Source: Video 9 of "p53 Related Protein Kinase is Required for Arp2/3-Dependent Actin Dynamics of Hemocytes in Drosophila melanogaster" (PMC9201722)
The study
The authors alter Prpk, the Arp2/3 complex and small GTPases such as Rab35 in Drosophila hemocytes (motile immune cells), and examine cell shape, actin, migration and immune function.

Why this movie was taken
It belongs to a set comparing random hemocyte migration in living pupae, 15-20 h after puparium formation, across genotypes. Here the hemocytes carry Prpk RNAi (Prpk-IR) and also overexpress wild-type Rab35 tagged with YFP. The Hml-Gal4 driver expresses GFP in hemocytes; the single greyscale panel shows fluorescence, in which GFP and YFP are not distinguished. Each frame is a confocal projection of 15 slices 1 µm apart (40x objective). The caption says every 2 min for 30 min, but the printed clock runs 0 to 30.72 min over 25 frames, about 1.3 min apart. Scale bar 50 µm.

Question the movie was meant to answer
How do pupal hemocytes with Prpk RNAi and added Rab35 move over half an hour, and what shapes do they take?

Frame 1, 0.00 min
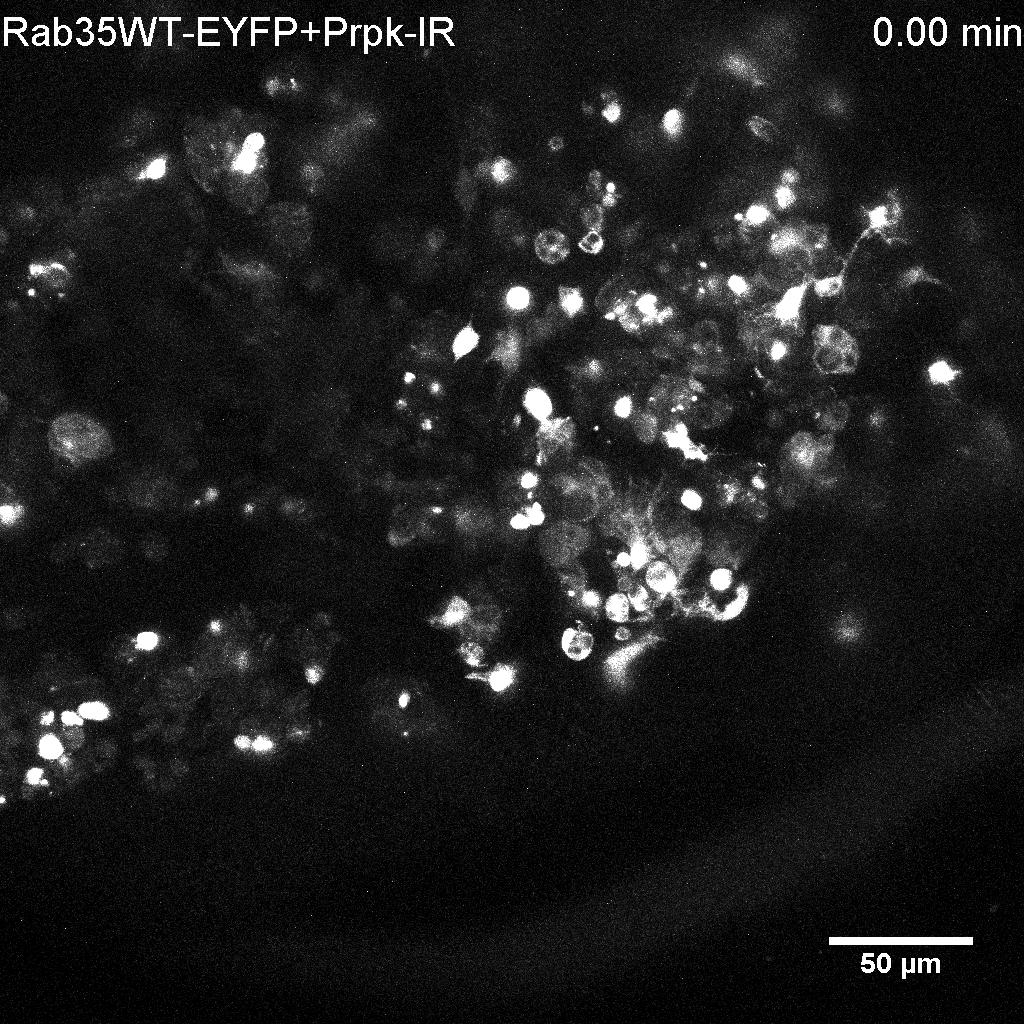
Hemocytes, here mostly macrophage-like plasmatocytes, move through the pupal body cavity during metamorphosis, when they are known to engulf dying larval tissue [PMC3863427]. Wild-type pupal macrophages crawl on broad lamellipodia [PMC8714073], where Arp2/3 builds branched actin, while adhesion and contraction bring the rear forward. Rab35 works in endocytic recycling and, in other cells, recruits actin regulators such as fascin and acts at phagocytic cups [PMC4502309]. The experiment lowers Prpk and adds Rab35, probably to test whether Rab35 can compensate for lost Prpk in shaping protrusions and driving migration.

At the start the population is mixed and crowded. Many hemocytes are compact and rounded, mostly 5-9 µm across, with no obvious protrusion, so they are either unspread or weakly attached; the smallest may be fragments or corpses. Others are spindle-shaped or spiky, and a few carry long thin processes, one stretching about 20 µm between neighbouring cells. Broad edges are few but present: a dim fan with radiating ribs spreads from the lower cluster, and a ragged veil lies against one bright oval cell. Several cells hold dark, rim-bounded compartments, which fit phagosomes or swollen endosomes, though the combined GFP and YFP signal cannot show whether Rab35 lines them. The larger, dimmer round bodies are probably spread or loaded hemocytes. One frame cannot reveal movement, and the projection may overlay cells from different depths.

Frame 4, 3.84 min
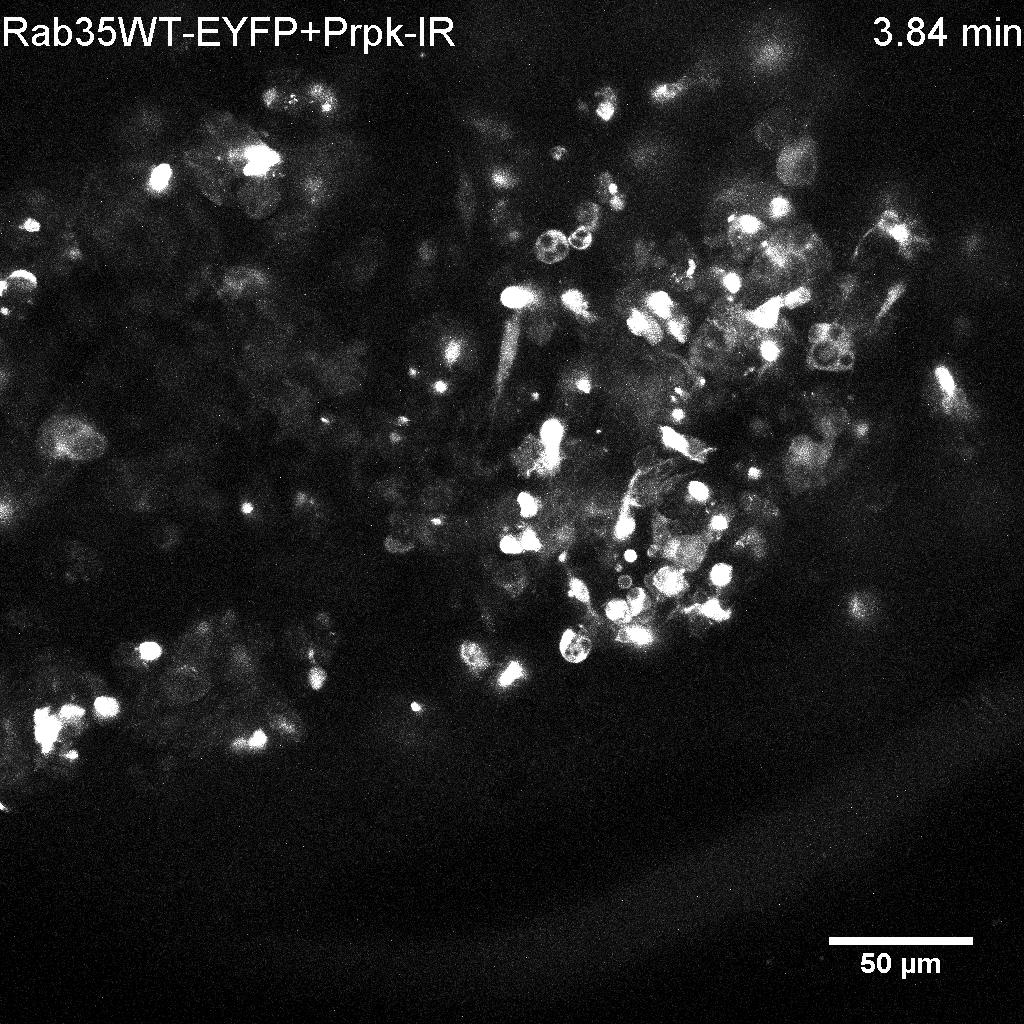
The hemocytes stay active, but most spend more effort changing shape than travelling. Protrusions reorganise within one or two minutes, so actin turnover and contractility are still at work despite Prpk RNAi. One spiky cell draws out into a tapered spindle about 40 µm long within the first 2.5 min, then largely holds that form. In the lower cluster, the fan with radiating ribs narrows into a slim body with a process that still ends in a thin veil. The long process between neighbouring cells still spans the gap at 2.56 min; at 3.84 its lower half is gone while a curved arm of about 15 µm remains on the upper cell, so the bridge probably detached at one end and is being pulled back.

Most compact cells move less than a body diameter. One bright oval cell advances about 11 µm, roughly 3 µm/min, behind the ragged veil, which keeps pace at its front. The veil is therefore probably its own lamella, and lamella-led crawling is possible in this genotype. Several vacuole-bearing cells in the clusters barely shift, which argues against whole-tissue drift, although a dim round cell with a bright cap drifts about 9 µm along the outer margin. Those compartments also persist, fitting stable phagosomes or endosomes.

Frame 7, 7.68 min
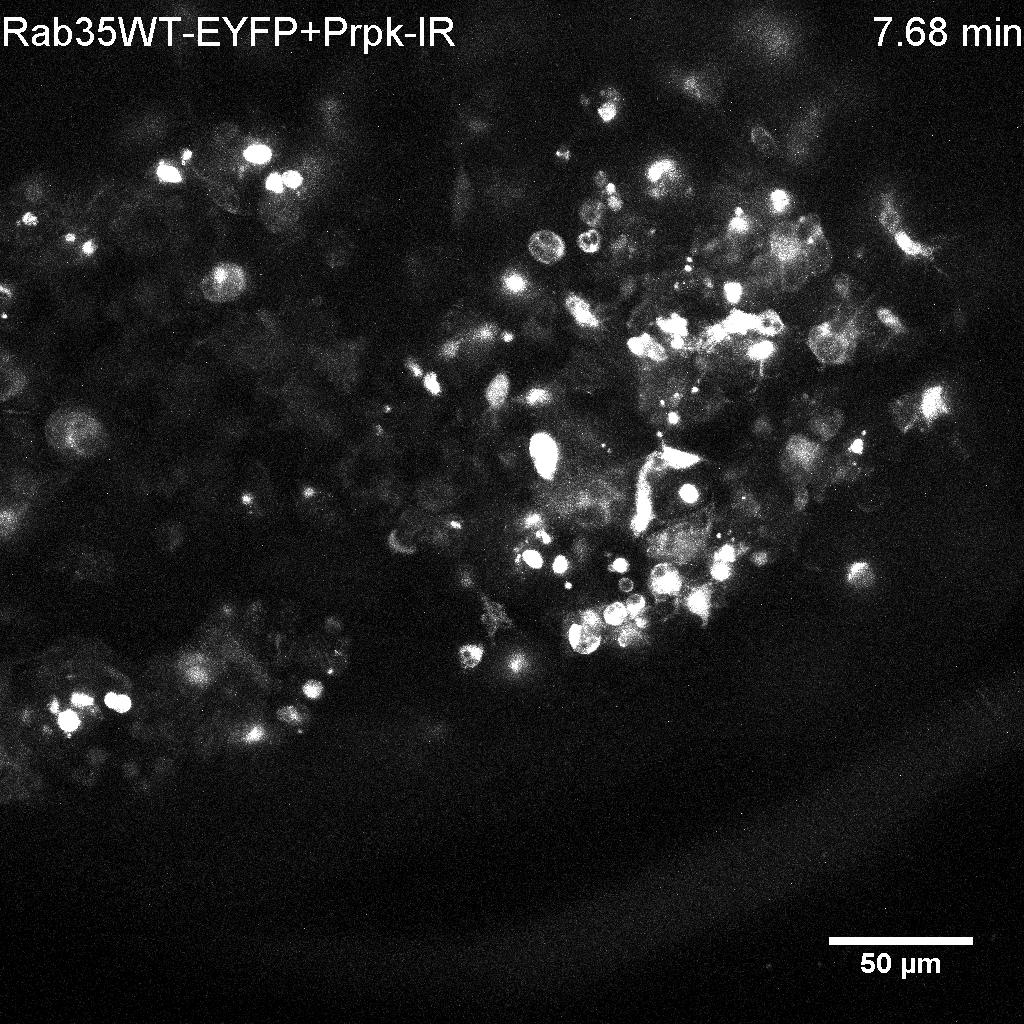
The hemocytes keep switching between extended and rounded forms, and in this interval retraction often pulls the body along. The long spindle shortens from about 40 µm to a compact oval of about 12 µm, but not evenly: its blunt end advances about 20 µm and the body shifts about 15 µm toward the tapered end, where a faint process persists. That fits a leading process that stays attached while actomyosin contraction brings the rear forward, roughly 4 µm/min. The bright cell led by a ragged lamella keeps it until 6.40 min, then is a smooth oval by 7.68, so this lamella lasts several minutes and is lost within about one.

Extension continues elsewhere: the formerly ribbed fan has become a rod whose tip meets a bright neighbour, and a spiky cell at the cluster's outer edge has elongated to about 20 µm.

In a large vacuole-bearing cell, the biggest compartment keeps its diameter of about 10 µm while smaller ones fade from view, so they probably rotated or left the imaged depth; nothing shows fusion. Such cells in the clusters again barely move, but the round capped cell at the outer margin travels another 13 µm, without visible protrusions.

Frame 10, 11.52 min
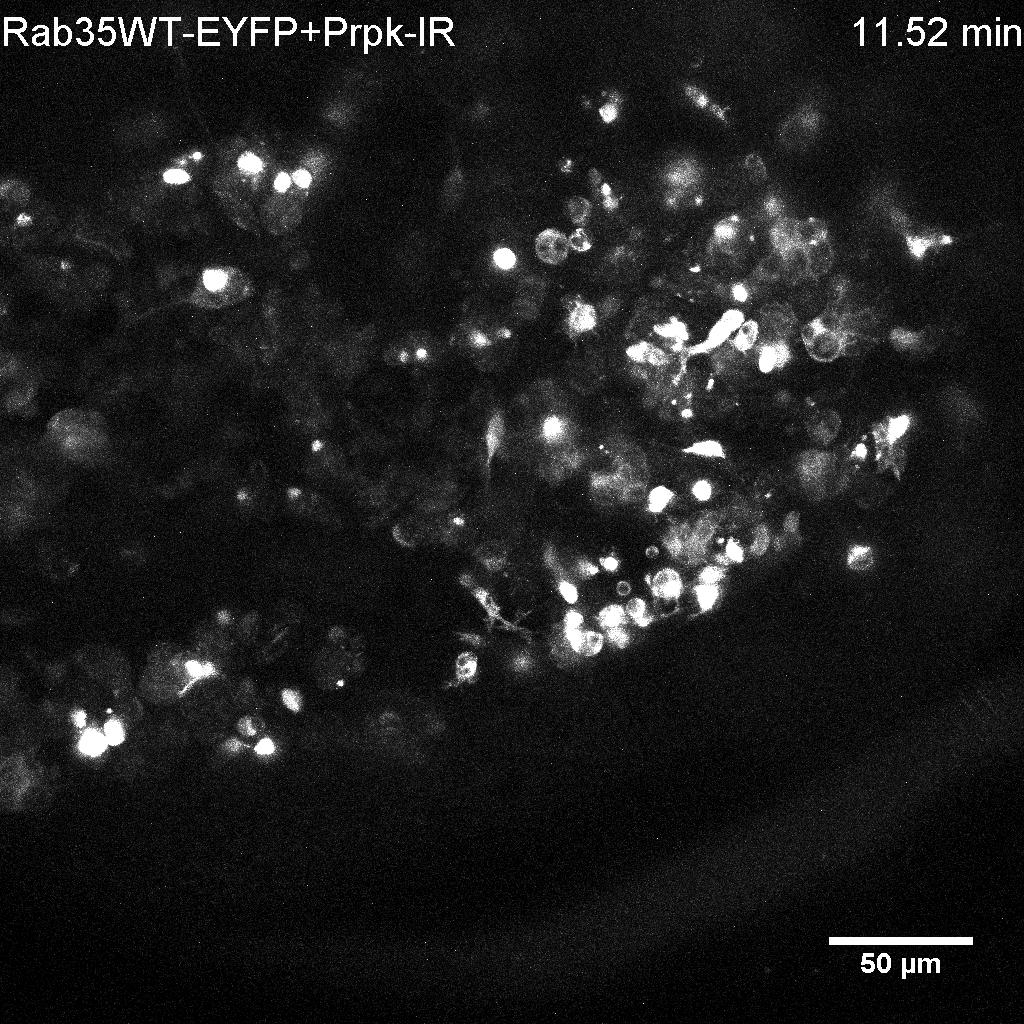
The hemocytes keep cycling between extension and retraction, and contact between neighbours is brief. The rod that had met a bright neighbour separates by 8.96 min, then shortens from about 27 µm to a 9-10 µm rounded body. Both ends draw in with little net advance, which fits lost adhesion plus actomyosin contraction. The former spindle behaves differently: it puts its tapered process out again and its body follows for about 17 µm, so this cell probably migrates along a persistent leading arm.

Other cells extend: a spiky cell beside the cluster sends out thin, branched processes, reaching about 30 µm overall. In the upper cluster, a merged bright mass resolves into a club-shaped cell with a slender tail and a separate vacuole-bearing cell.

The outer skirted cell also travels, moving about 15 µm inward at roughly 4 µm/min toward its ragged skirt. Some hemocytes can therefore still couple protrusion to body movement. Where two ovals lay at 8.96 min, a hooked, 27 µm cell lies at 10.24; by 11.52 a comet-shaped cell sits at the hook's inner end with a fading tail behind. One oval probably stretched and then pulled in its rear, though a cell entering from another depth remains possible.

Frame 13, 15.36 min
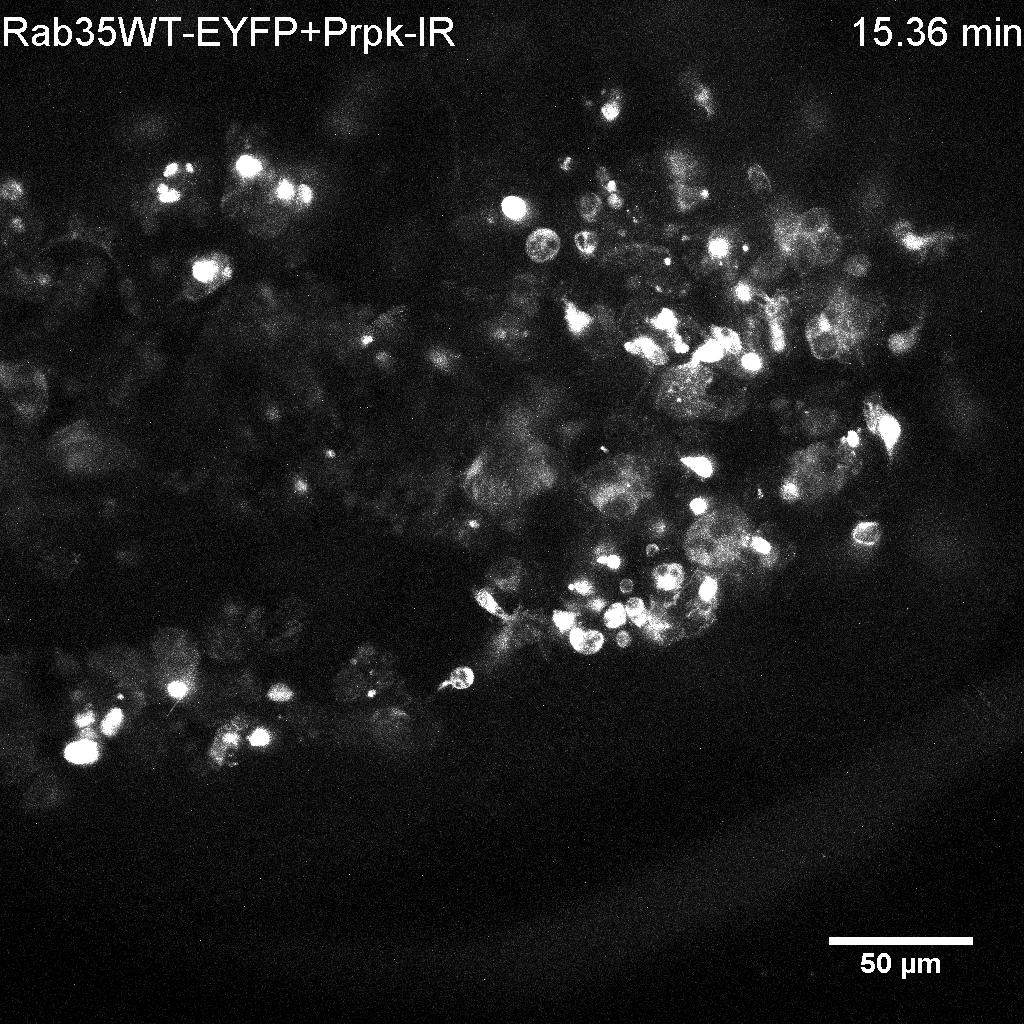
Some hemocytes now move in short bursts, while most keep reshaping in place. A bright round cell beside two vacuole-bearing neighbours stretches by 12.80 min, re-rounds by 14.08 about 16 µm away, then nearly stops. This step, roughly 6 µm/min, looks like coupled extension and rear contraction, although no broad lamella is visible and overlapping cells could mimic part of it. Its neighbours shift far less, so drift is unlikely. The former spindle, now dimmer, continues about 13 µm further along its tapered process.

Elsewhere, the club-shaped cell shortens as its head draws toward its tail. The branched cell beside the lower cluster becomes polarized: its body condenses into a rod while a dim, fringed fan spreads from the end facing the cluster, so its branches are partly replaced by a broader edge. Meanwhile, a frilly cell in the upper cluster extends to about 20 µm. The outer skirted cell shifts its ragged edge from one side of its body to another, so it is probably turning.

The round vacuole-bearing cell at the outer margin, now showing one large compartment, jumps about 9 µm after 14.08 min and then stops. No protrusion leads it, so crawling and passive displacement both remain possible.

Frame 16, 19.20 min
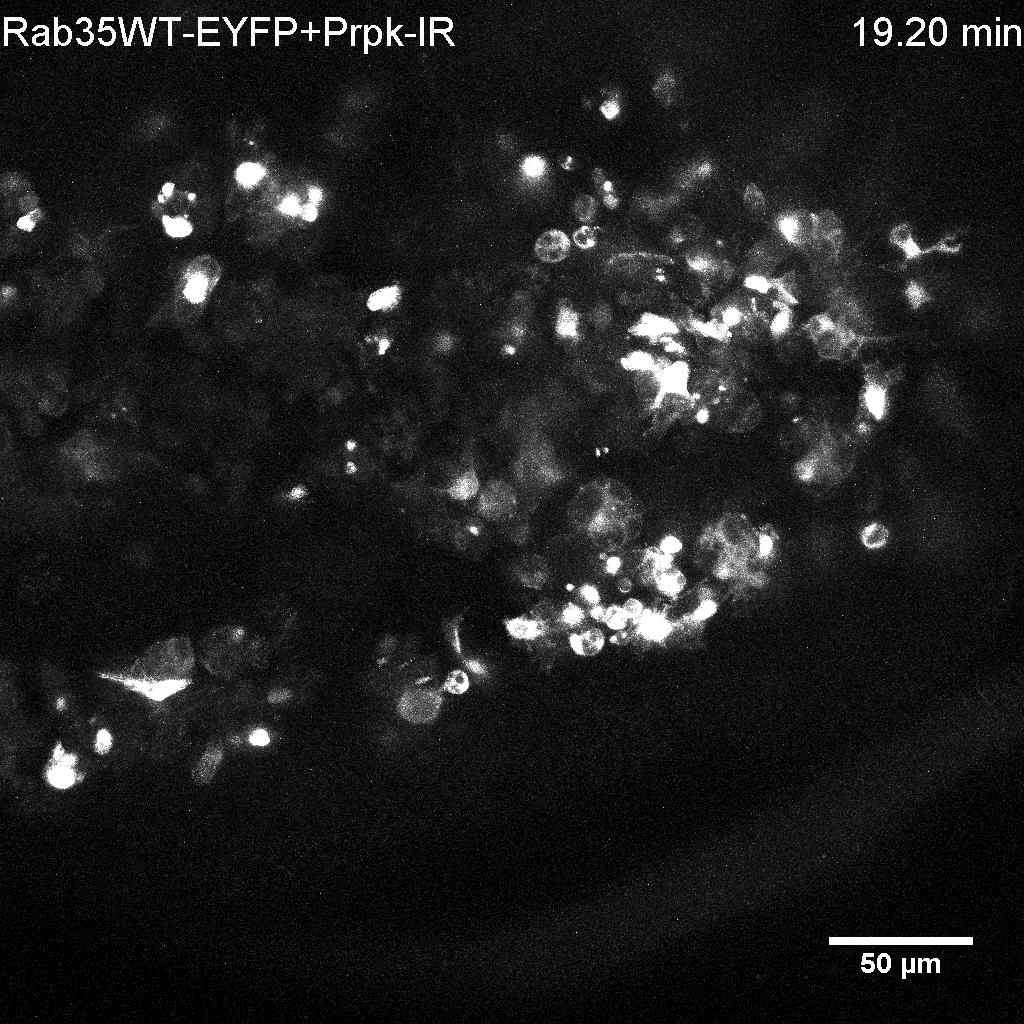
Several hemocytes now turn protrusion into travel, while others spread or round up in place. The outer skirted cell keeps its ragged edge toward a spread vacuole-bearing neighbour and advances about 11 µm that way, so its turn at the last interval held. Near it, a cell with a curved process moves roughly 16 µm in the direction of that process, which therefore probably acts as a leading arm rather than a trailing tail. Beside the lower cluster, the rod with a fringed fan stays put until 17.92 min, then its body jumps about 15 µm toward the fan by 19.20, as expected if the front adheres and the rear contracts. The former spindle ends its run about 8 µm further on, rounded beside a large dim body.

In the upper cluster, a bright mass separates from a vacuole-bearing cell, shifts about 17-20 µm onto a large dim body and becomes star-shaped, with fine processes beneath it. In the lower group, a round cell sends out a thin process, then flattens into a 33 µm wedge along another dim body. Both may be spreading over these bodies as a substrate or target, but the projection cannot prove contact.

Most small vacuole-bearing cells stay nearly still, so motility remains uneven across the population.

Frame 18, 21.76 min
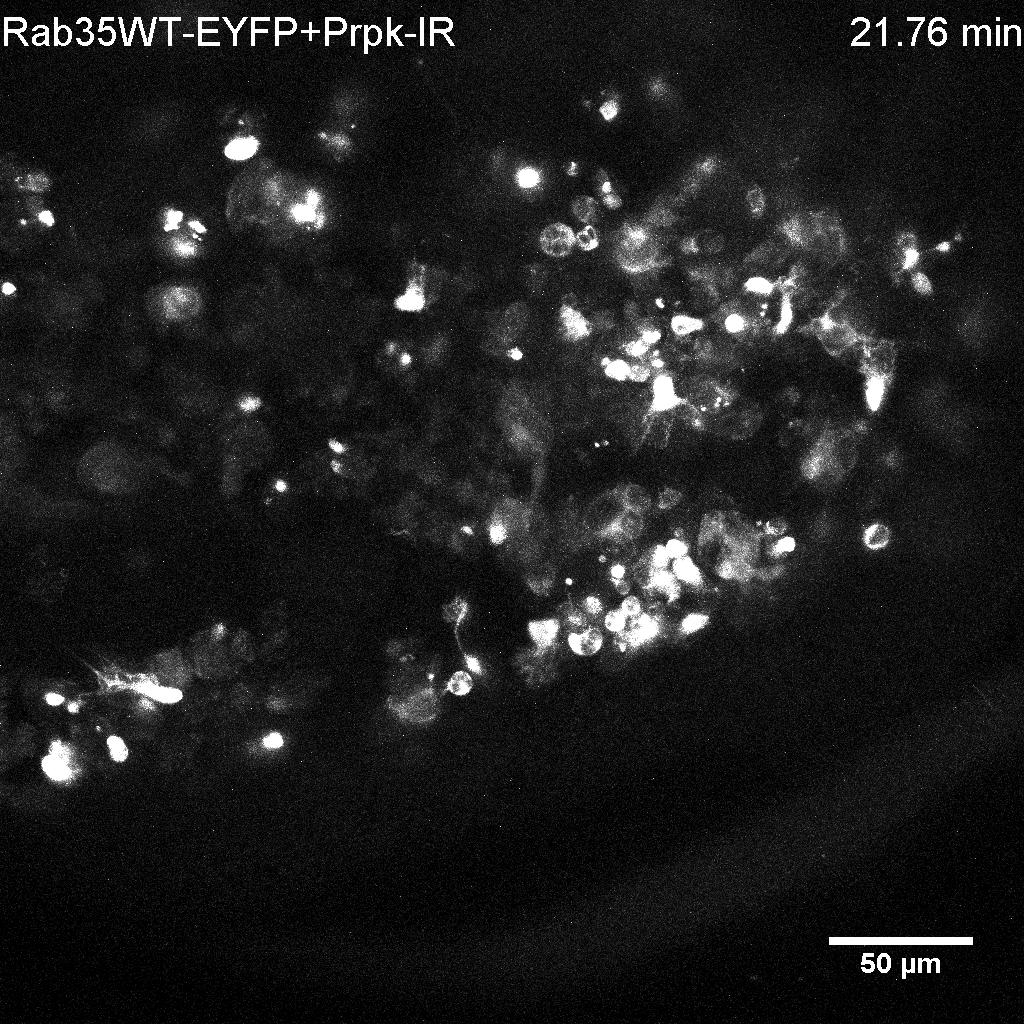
Several hemocytes now become polarized, with a compact body and finely divided protrusions mostly on one side, but few turn this into travel. The wedge-shaped cell splits into a dense rod and a splayed set of branching processes by 20.48 min, while its body barely moves. The star-shaped cell draws into a narrower body above a fringe of processes about 15 µm long. These processes probably contain bundled actin, although actin is unlabelled and a thin lamella between them could be too dim to see.

A blurred cell next to a small vacuole-bearing cell, outside the lower cluster, thins its curved process to a shaft about 19 µm long with an expanded tip, while its body stays put. A similar shaft with a swollen tip forms on a cell at the upper margin, so a long arm does not by itself move the body. The cell near the skirted cell advances only about 4 µm more and comes up against that upper-margin cell. The outer skirted cell extends its ragged edge to a spread neighbour but also advances only about 4 µm.

One upper cell does travel about 9 µm, elongating and then rounding up, consistent with protrusion followed by rear retraction. Round vacuole-bearing cells again stay nearly still.

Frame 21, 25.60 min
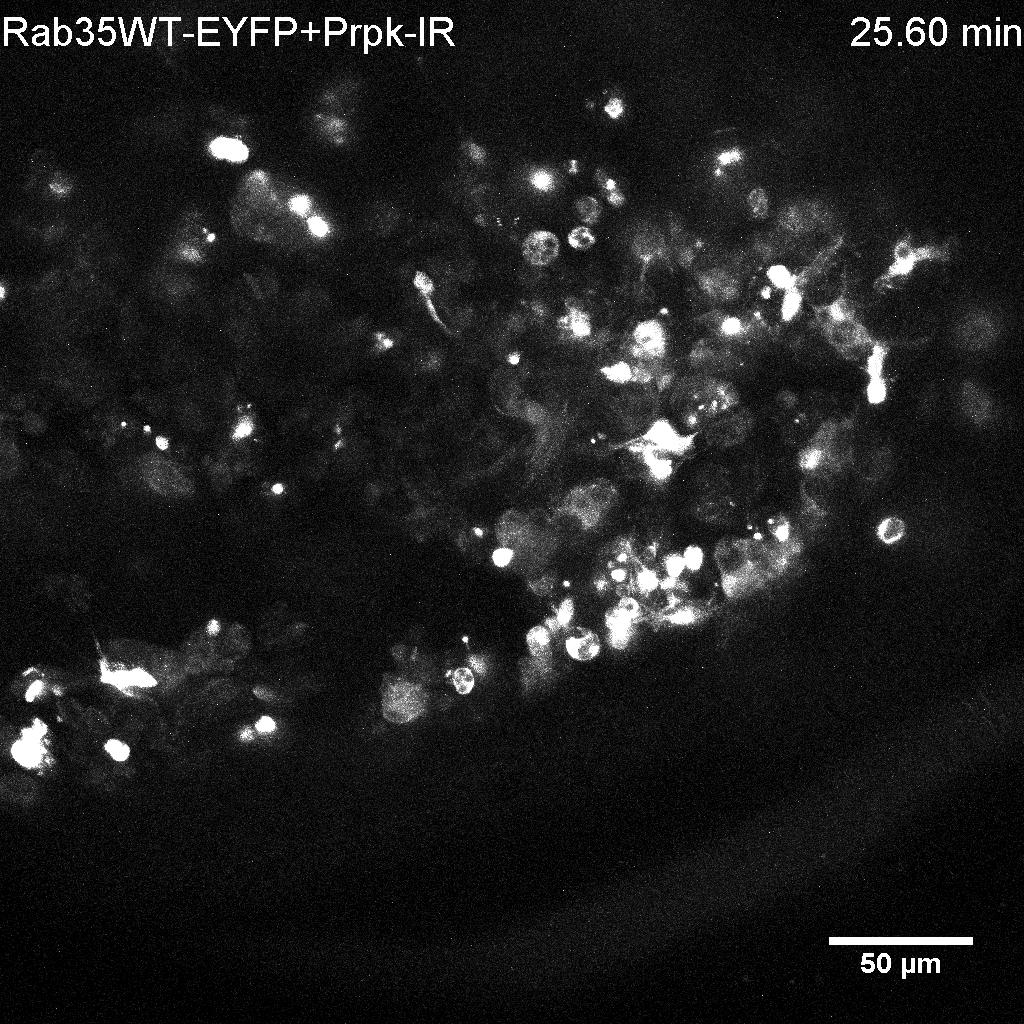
Two cells that polarized in the last interval now follow their protrusions, so in them the divided processes do lead travel, only with a delay of a few minutes. The star-shaped cell moves about 15 µm toward its fringe, roughly 4 µm/min, widening into a triangle with tapered arms nearly 30 µm across. A small body with a thin process, visible just beyond the fringe from 23.04 min, abuts it by 25.60; overlap in depth could mimic contact. The branched rod first gathers its splayed processes into a small ribbed fan at 23.04-24.32 min, then pulls its rear forward about 9 µm while its front stays put, leaving a compact cell with one fine process, which fits front adhesion plus rear actomyosin contraction.

Elsewhere, reshaping dominates. The thin shaft outside the lower cluster shortens to a dot on the blurred cell and nearly disappears, without drawing its body along, while the outer skirted cell narrows its ragged edge into a thick column without advancing. A frilled cell becomes a tadpole within the last 1.3 min, with a process that brings its length to about 27 µm. Vacuole-bearing cells shift only up to about 7 µm.

